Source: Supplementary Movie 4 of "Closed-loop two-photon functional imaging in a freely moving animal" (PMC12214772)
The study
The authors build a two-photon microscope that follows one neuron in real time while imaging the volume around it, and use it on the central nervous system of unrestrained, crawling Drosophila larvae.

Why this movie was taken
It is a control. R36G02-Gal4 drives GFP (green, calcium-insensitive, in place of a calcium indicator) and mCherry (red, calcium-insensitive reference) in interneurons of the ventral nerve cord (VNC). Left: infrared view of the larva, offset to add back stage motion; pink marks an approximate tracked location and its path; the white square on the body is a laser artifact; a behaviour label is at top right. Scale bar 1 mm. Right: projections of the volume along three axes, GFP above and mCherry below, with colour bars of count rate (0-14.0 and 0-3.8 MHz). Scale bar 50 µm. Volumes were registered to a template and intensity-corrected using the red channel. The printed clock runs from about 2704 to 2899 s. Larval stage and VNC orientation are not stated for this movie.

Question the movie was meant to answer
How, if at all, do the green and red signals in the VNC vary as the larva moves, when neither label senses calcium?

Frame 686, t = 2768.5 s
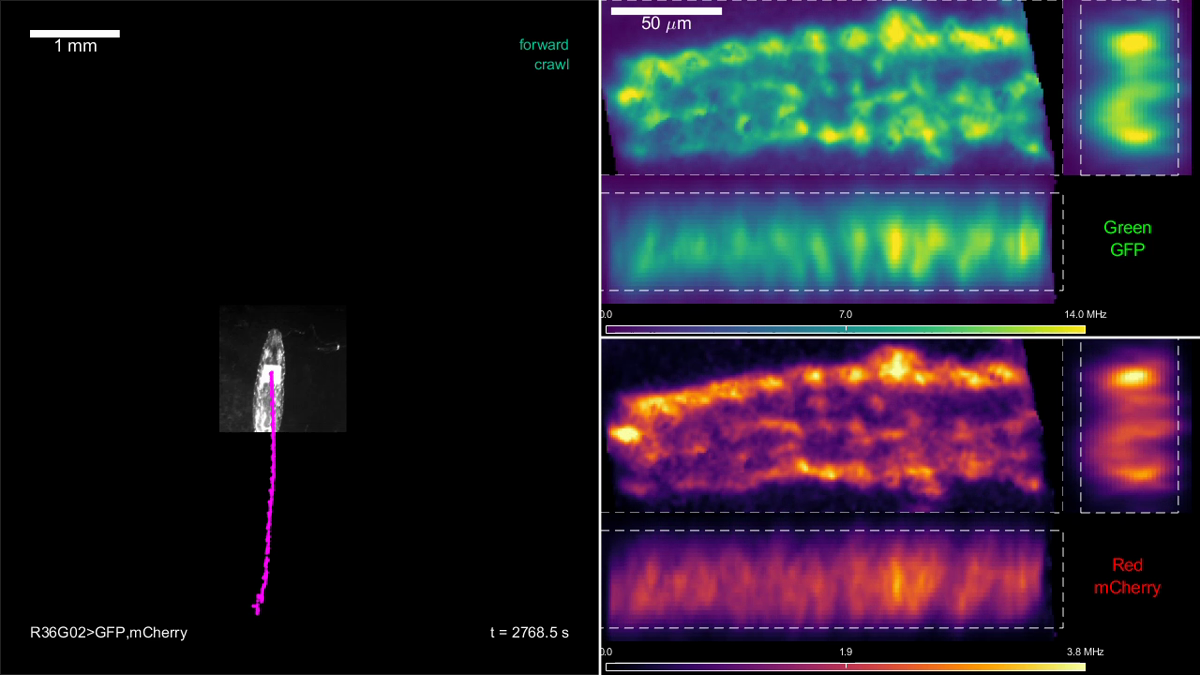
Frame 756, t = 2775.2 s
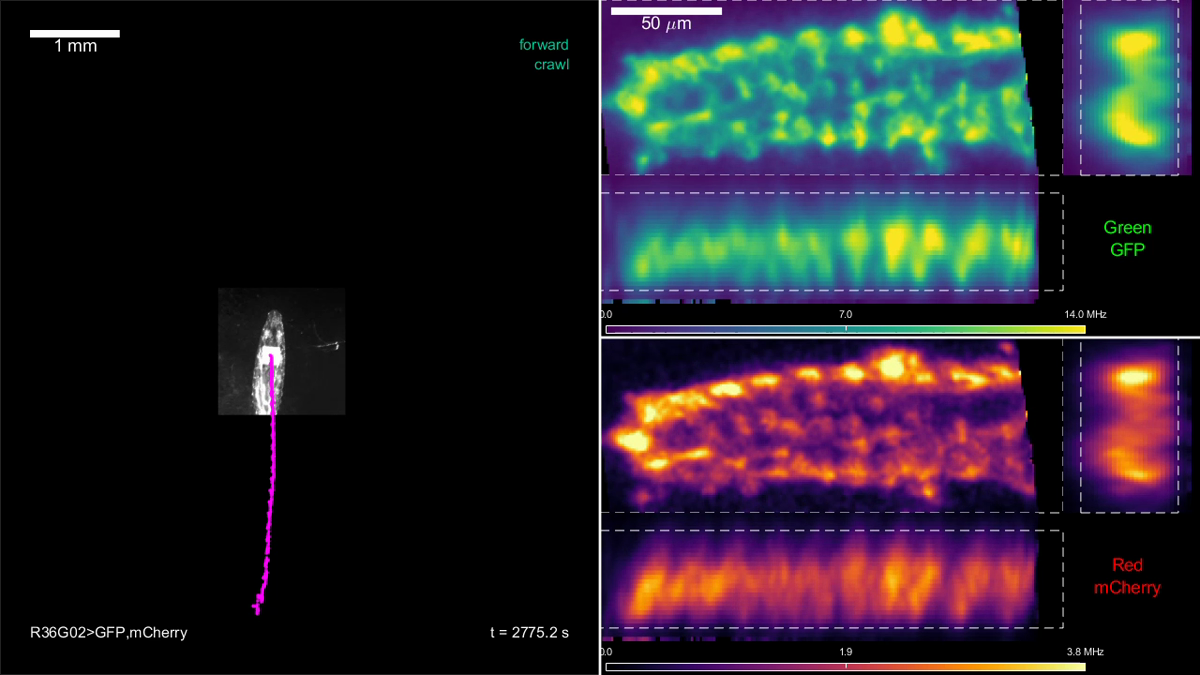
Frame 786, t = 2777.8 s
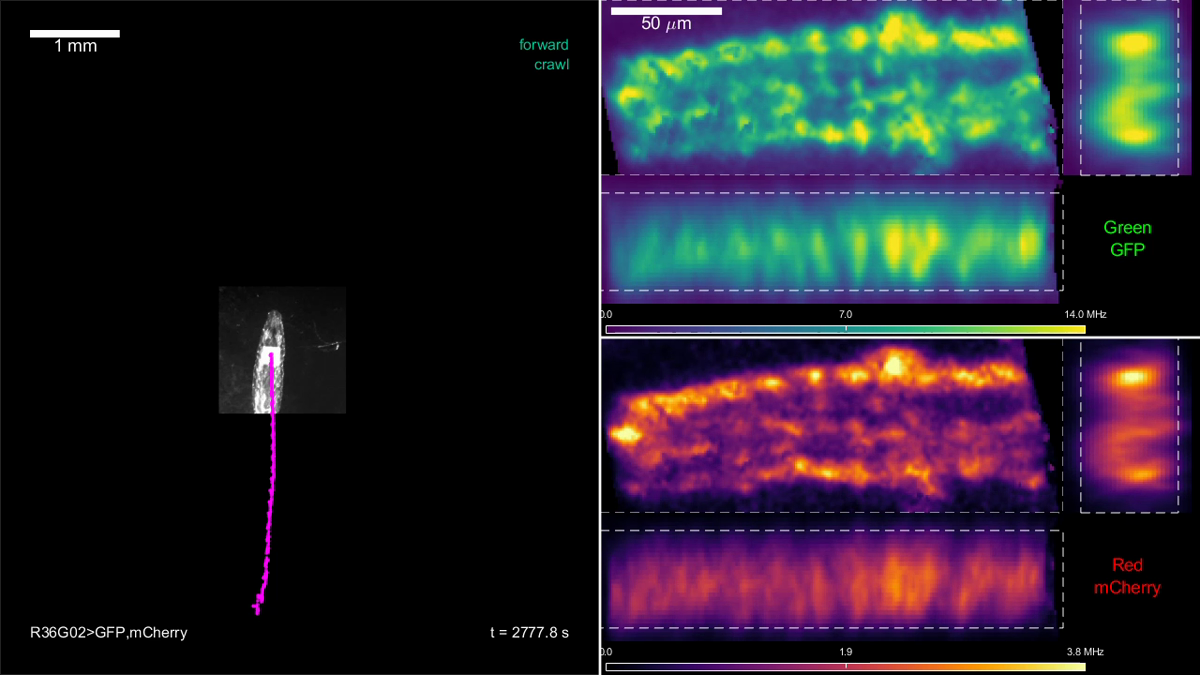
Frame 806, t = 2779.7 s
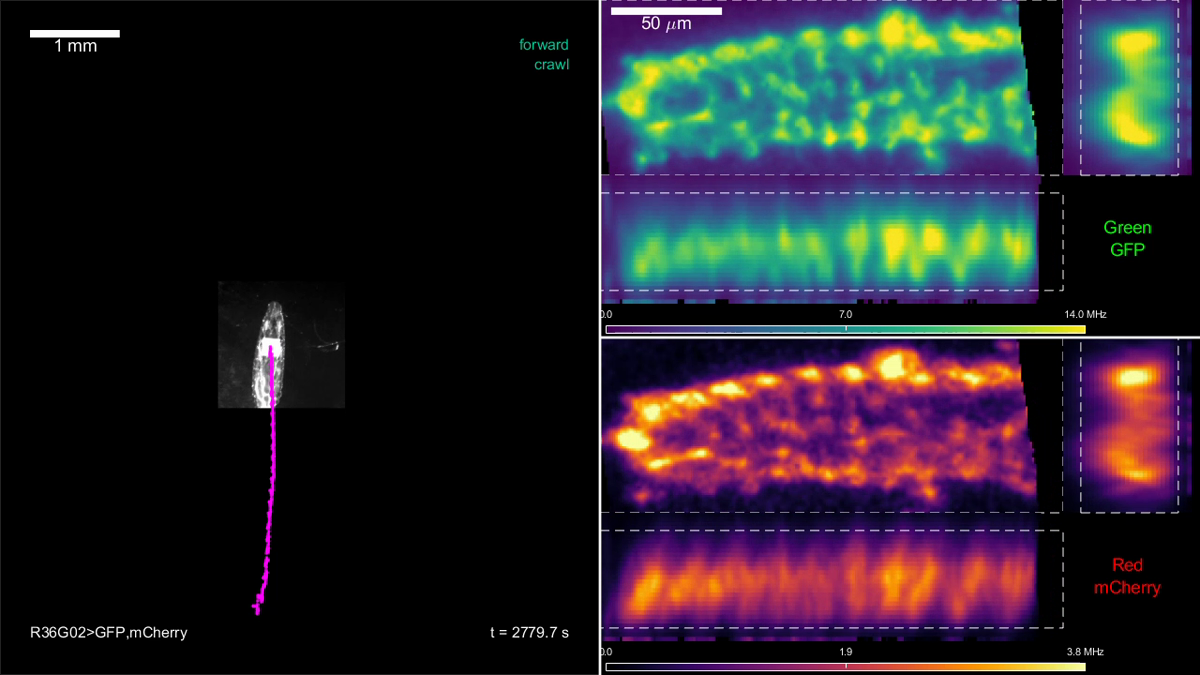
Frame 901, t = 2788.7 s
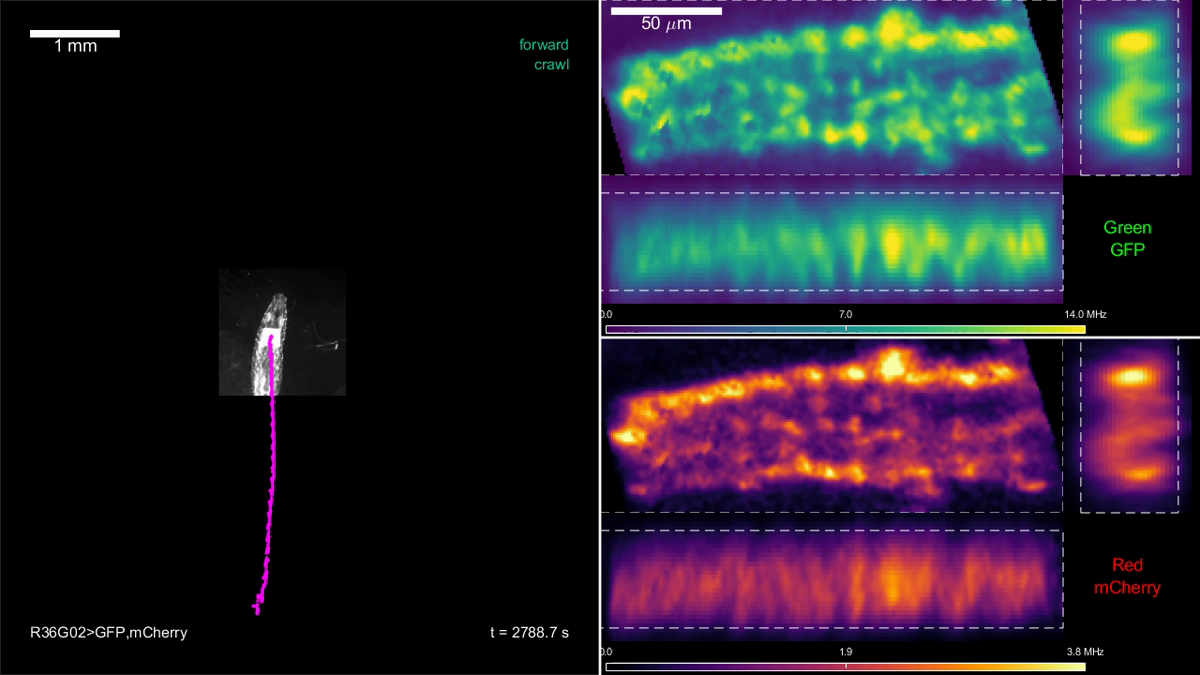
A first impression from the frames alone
MCherry falls about twice as much as GFP at the tail, so the reference channel creates false activity. In each strong distortion the tail streak loses about 40-45% of its mCherry but only about 15-25% of its GFP, then rebounds with the same inequality. A green/red ratio would rise locally by about a third and then drop within a second, in cells that cannot report calcium. A shared motion or laser-power loss should scale both channels equally, so the mismatch needs a cause. Possible causes (inference) are that mCherry is more punctate while GFP fills cells or sits on diffuse background, that the channels differ in background or saturation, or that focus or absorption differs with depth.

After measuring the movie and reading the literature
Red reference dims more than green at tail
In one crawling fly larva carrying two dyes that do not sense calcium, the red reference in a strand at the tail end of the nerve cord dimmed more than the green in 41 of 41 movement-linked dips, so the green/red "activity" ratio rose there by about a quarter on average with nothing to sense; why the two colours differ is not settled.

Neither label here senses calcium, so the green/red ratio should stay flat. Over the middle of the cord it does: in 41 events picked from depth motion, not from the ratio, mid-cord GFP and mCherry both fell 1.5% and the ratio stayed at x1.00. At a neurite streak near the tail it did not. There mCherry fell more than GFP in 41 of 41 events, by a median 28% against 10%, and the ratio rose 1.26-fold. The first reader's larger figures describe the strongest frames (-46 vs -16.5%). The tip and landmark are too clipped to judge.

The reader's own refutation was equal fractional loss in background-subtracted raw data. Movie 5 shows the same recording without registration or intensity correction; after my own rigid alignment the losses are 36.5% and 18.6%, again 41 of 41. Only 14 of 41 are at least twofold, so "twice" is a median. Background offset and the correction pipeline are not the cause by themselves.

The dips belong to movement: 41 of 52 ratio peaks fall beside a depth event, against 26 expected. Beyond that, cause is inference. Green follows red at about 0.7 on a log scale in all three cord regions tested, and outside the tail the ratio falls where red rises. That suggests diffuse green diluting structure that moves, and displaced resting images give unequal loss. But fitting shift and blur to red and applying them to green predicted only 1.02-1.15-fold, so two-dimensional mixing is not enough. Three-dimensional displacement or the separate 920 and 1070 nm beams remain; a 5% tail offset and the depth profiles favour some optical part. I put displacement at 50% and optics at 35%. Raw three-dimensional photon data would decide, and were not available.

The paper already plots the consequence. Fig. S3d shows the rearmost midline volume rising about 1.45-fold and the next 1.23-fold, and S3h a posterior red hot spot. The text says "minimal modulation" and Methods assume equal effects. Fig. S4 shows milder swings in EL>GFP larvae, and an earlier study reports about 20%. The no-wave conclusion and the nearly threefold GCaMP changes stand. No independent movie could test repetition, and Movie 1's posterior red was steady. The finding is a local caution about one larva's reference channel.

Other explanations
1. Separate excitation beams: GFP only by 920 nm, mCherry only by 1070 nm, so focus, aberration and depth efficiency may differ. FOR: tissue moving to the low-depth side gains green (tail up to 26%, mid 13%, landmark 11%) but little red (7, 1, 0%); the extra 5% tail offset; the failed 2-D fits. A larger green focal volume would also give contrast compression. AGAINST: mid and upper intercepts are zero and the ratio falls where red rises; green-minus-red depth offset changes sign between tip and tail. About 35% as main cause; may act jointly. Not excluded.

2. Background or display offset: background-subtracted raw loss is still -18.6 vs -36.5%. A uniform offset is rejected; local green haze is part of the best explanation.

3. Clipping or photon pile-up of green: streak 0-1% clipped; pile-up expected to be only a few percent (inference). About 3%.

4. Registration or intensity correction as sole cause: same multiplier on both channels, effect present uncorrected. My own rigid alignment is imperfect in events (correlation 0.954 vs 0.972 at rest). About 6%.

5. Tracking-spot cross-talk in red (under 10%): should not be local. About 3%.

6. Real photophysical or pH change: untested. About 3%.

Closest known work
Nearest: PMC12214772 (source, opened), which already plots the ratio pulse (S3d) and the posterior red hot spot (S3h). Left as new: the per-event, per-channel loss (red more in 41/41), its presence uncorrected after background subtraction, and the 0.7 compression of green against red. The cause is not new knowledge because it is not established.

PMC10303936 (opened): same group, A27h GFP/mCherry controls with about 20% ratio fluctuation; one laser for both dyes; no channel-by-channel loss.
PMC9518861 (opened): two-channel correction works only when artefacts are shared equally; worms, no local excess red loss.
PMC7318612 (opened): depth-motion artefacts depend on each structure's depth profile; mice, no GFP/mCherry mismatch.

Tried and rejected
Went against my reading: whole-tail shift/blur fit predicts x1.02 vs x1.30 and local fit x1.03 (gain free) or x1.15 (gain fixed) vs x1.26; resting line explains about 40%; raw loss is at least twofold in only 14/41 events and whole-tail ratio never exceeds 1.2; 11 of 52 ratio peaks are not near a depth event; Movie 1 shows no excess posterior red dipping; correlation of ratio change with resting ratio is only -0.35. A flexible warp fit returned nothing and was replaced by checks. Blur alone is insufficient (16 px: -23/-32%). Rejected: uniform background, clipping of the streak, correction pipeline as sole cause, whole-cord dimming.

